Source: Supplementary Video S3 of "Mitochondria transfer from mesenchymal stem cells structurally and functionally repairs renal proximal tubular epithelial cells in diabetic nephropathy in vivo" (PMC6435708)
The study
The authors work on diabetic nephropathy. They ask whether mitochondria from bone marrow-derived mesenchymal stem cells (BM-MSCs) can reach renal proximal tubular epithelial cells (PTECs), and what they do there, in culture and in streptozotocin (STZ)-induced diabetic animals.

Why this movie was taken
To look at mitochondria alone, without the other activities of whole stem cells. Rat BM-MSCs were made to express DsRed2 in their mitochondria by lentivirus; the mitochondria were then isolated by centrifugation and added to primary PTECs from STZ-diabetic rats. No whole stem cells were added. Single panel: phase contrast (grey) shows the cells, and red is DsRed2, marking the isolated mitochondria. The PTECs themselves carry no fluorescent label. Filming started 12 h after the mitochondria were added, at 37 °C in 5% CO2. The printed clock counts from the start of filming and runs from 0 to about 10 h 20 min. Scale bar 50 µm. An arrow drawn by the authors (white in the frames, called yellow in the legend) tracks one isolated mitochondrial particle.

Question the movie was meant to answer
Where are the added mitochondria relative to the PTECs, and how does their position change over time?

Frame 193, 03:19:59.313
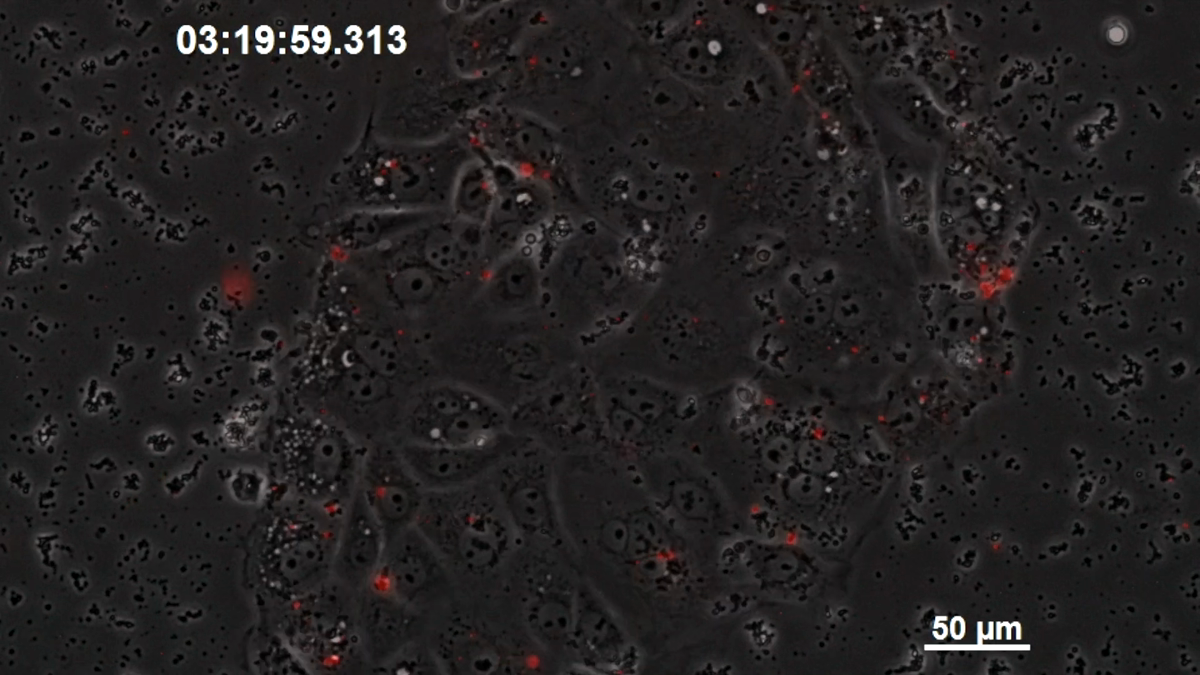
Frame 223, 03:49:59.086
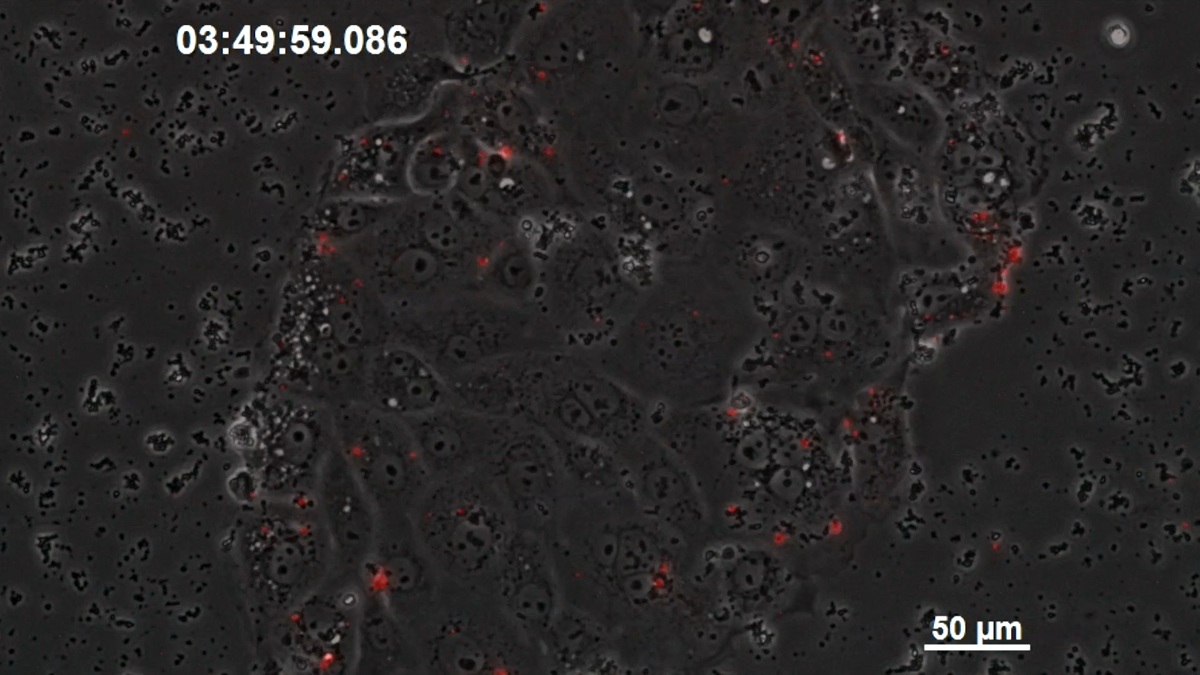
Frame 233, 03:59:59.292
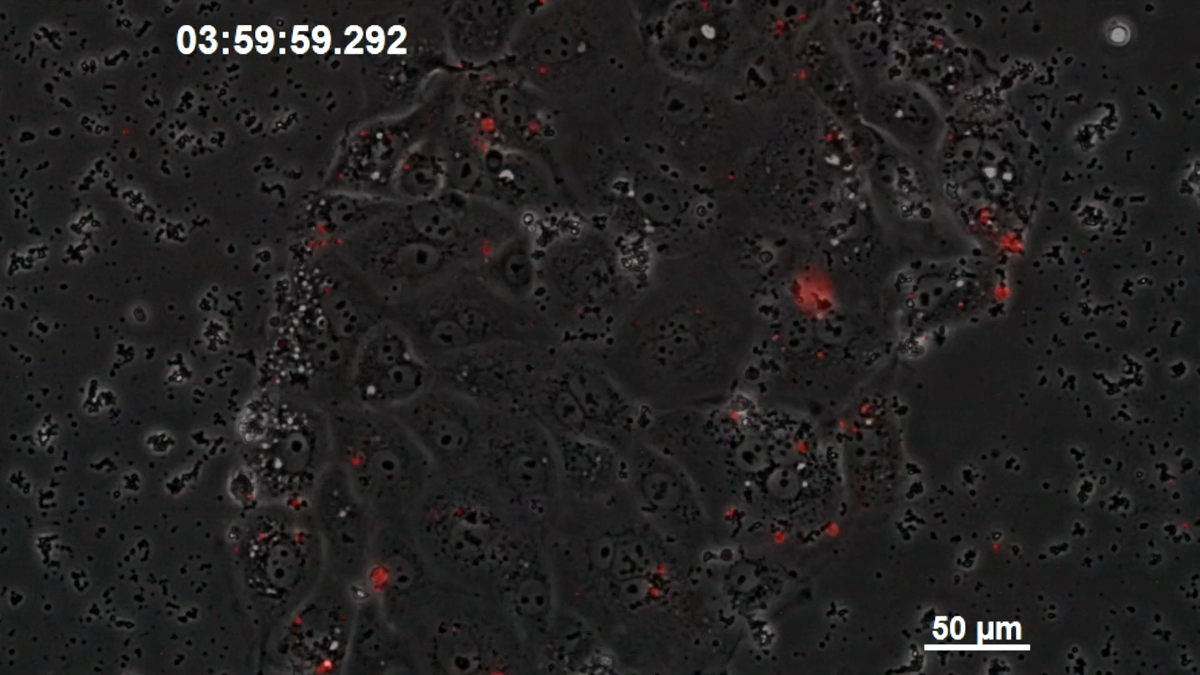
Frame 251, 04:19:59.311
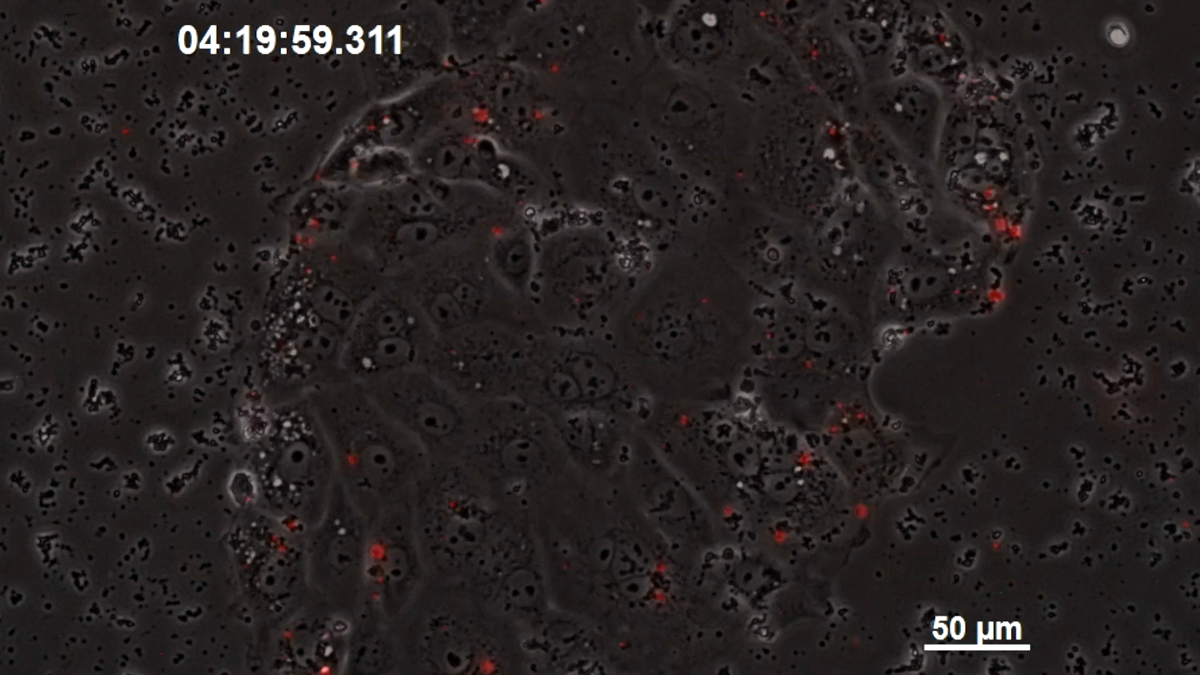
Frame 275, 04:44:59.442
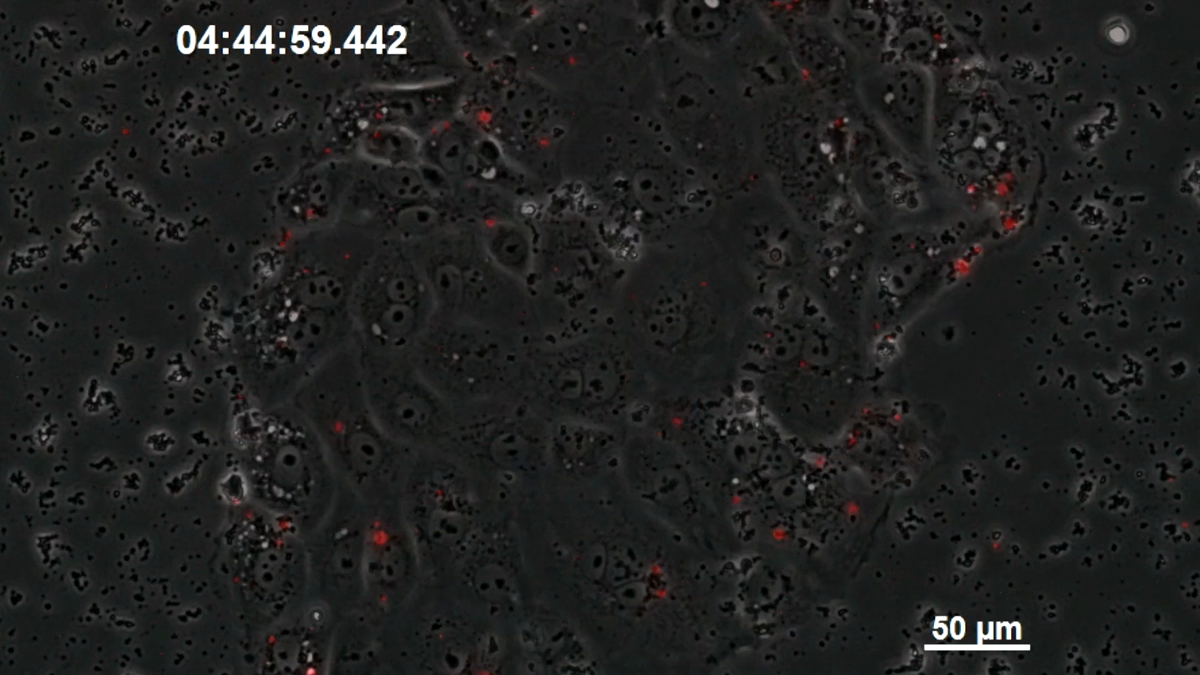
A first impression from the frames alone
Retreating epithelium leaves ground almost free of preparation debris. Seen in frames: the ground exposed from about 3:30 and widened until about 7:30 carries very few dark granules, while ground the cells never covered stays densely littered with a sharp boundary between them. Earlier notes record that part of the cleaned ground was littered before the cells spread over it. The same cells are rich in dark granules and phase-bright vesicles. Inference: PTECs sweep up or engulf particles generally, so DsRed2 collection may be part of unselective scavenging rather than recognition of mitochondria.

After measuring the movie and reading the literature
Kidney cells strip dark debris from ground crossed
In one movie, a sheet of diabetic-rat kidney tubule cells carried away 42 of 44 dark specks from ground it covered and later left, while 355 of 360 specks it never reached stayed where they were.

The untested part comes first: this movie cannot show that red mitochondria are collected by the same process as the dark litter. No clear red particle was seen at rest on bare ground and then overrun, and there is no inert-particle or Control-cell movie.

What can be tested is whether the retreating sheet really cleaned its ground. It did. The movie has 125 distinct images 5 min apart, with under 2 px of drift, which I removed. I mapped cell cover from local motion and followed stationary dark granules. Of 44 that lay well inside the footprint and were later exposed, 2 stayed (right 1 of 33, left 1 of 11). Of 360 never covered, 355 stayed. Granules clump, so the safer count is patches: 9 of 11 re-exposed patches kept nothing, while 31 of 35 unreached patches lost nothing. A looser mask leaves 16 of 65 in place, mostly at its over-reaching rim or after brief cover. By area on the right, swept ground fell from 7.4% to 1.5% dark pixels by 7 h, unreached ground from 5.4% to 4.9%; the left was weaker. No ridge formed outside the footprint. Washing, focus loss and pushing aside therefore fail as main causes.

Two clumps followed by eye moved inward with the cells, and a neighbour the edge did not cross stayed. Removal by the cells is seen. Engulfment is inferred: phase contrast cannot separate inside from on top, and one clump rode the retracting edge.

The label 'preparation debris' is doubtful. Fig. 2c shows similar granules around STZ-PTECs given no mitochondria and clean ground by Control-PTECs, one panel each. The paper's Fig. 3a inset does place DsRed2 within a cell, and Supplementary Fig. S3 shows uptake rising with dose, higher in STZ cells. Both fit either specific uptake or scavenging. One study argues the two routes differ.

S4 partly repeats the loss of litter under advancing cells, though its reference patch also dimmed and some clumps stayed visible. S1 and S2 cannot test it.

I found no report of clearing in the source paper. The behaviour is known: spreading sheets clear microparticles and debris, and tubule cells are non-professional phagocytes. What is left is a new cell type and the retreat evidence, useful as a caution that uptake assays on littered dishes need an inert-particle control.

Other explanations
1. Ground always clean: excluded for the swept zone (0.074 before, 0.015 after); cannot be excluded where cells already sat at 0 h.
2. Washed off, dissolved or out of focus: excluded as main cause; 355 of 360 never-covered granules stay.
3. Pushed outward: not supported; no rise outside the footprint, and all 18 right-side granules within 10 px of it stay.
4. Stuck to the cell surface or to matrix peeled off with the sheet, not engulfed: open, about 30% as the main route; one clump rides the edge.
5. Mask error: explains the loose-mask survivors; tightening goes 16/65, 2/44, 1/38.
6. Litter is the mitochondrial preparation, as the finding's title assumes: doubtful as the sole source. Fig. 2c shows similar granules beside STZ-PTECs given nothing at 12 h and clean ground by Control-PTECs (one panel each). Supplementary Fig. S2b shows non-mitochondrial material around an isolated mitochondrion, so some contribution from the preparation is possible.

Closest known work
NEAREST, PMC5691206 (opened by keyword): monolayers spreading from S180 sarcoma aggregates clear about 1 um particles, edge cells fill with them, confocal shows internalisation, and migrating cells also 'cleaned the substrate of all debris'. Same: collective clearing by the margin. Left as new: primary diabetic-rat PTECs, and proof of clearing by ground re-exposed on retreat.
PMC4792540 (opened): proximal tubule cells as KIM-1 non-professional phagocytes of dead cells; no substrate clearing shown.
PMC4868981 (opened by keyword): isolated mitochondria enter by a macropinocytosis-like route needing an intact outer membrane and its proteins, argued to differ from debris uptake; cuts against extending this result to mitochondria.
PMC2195451 (abstract only): phagokinetic-track assay. PMC4190914, PMC5634993 (abstracts only): macropinocytic or actin-dependent uptake of isolated mitochondria.

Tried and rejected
Left-margin area test: little re-exposed ground, weak result at 8 h (0.054 to 0.046). Red-versus-dark comparison: no usable overrun red particle; the one candidate is a faint fixed 4-px spot, probably a camera pixel. Per-granule p-values: dropped because granules clump. First granule script failed with a shape error and was rerun. S4 automatic footprint: unreliable, because litter moves and flat cells are quiet; only patches measured.

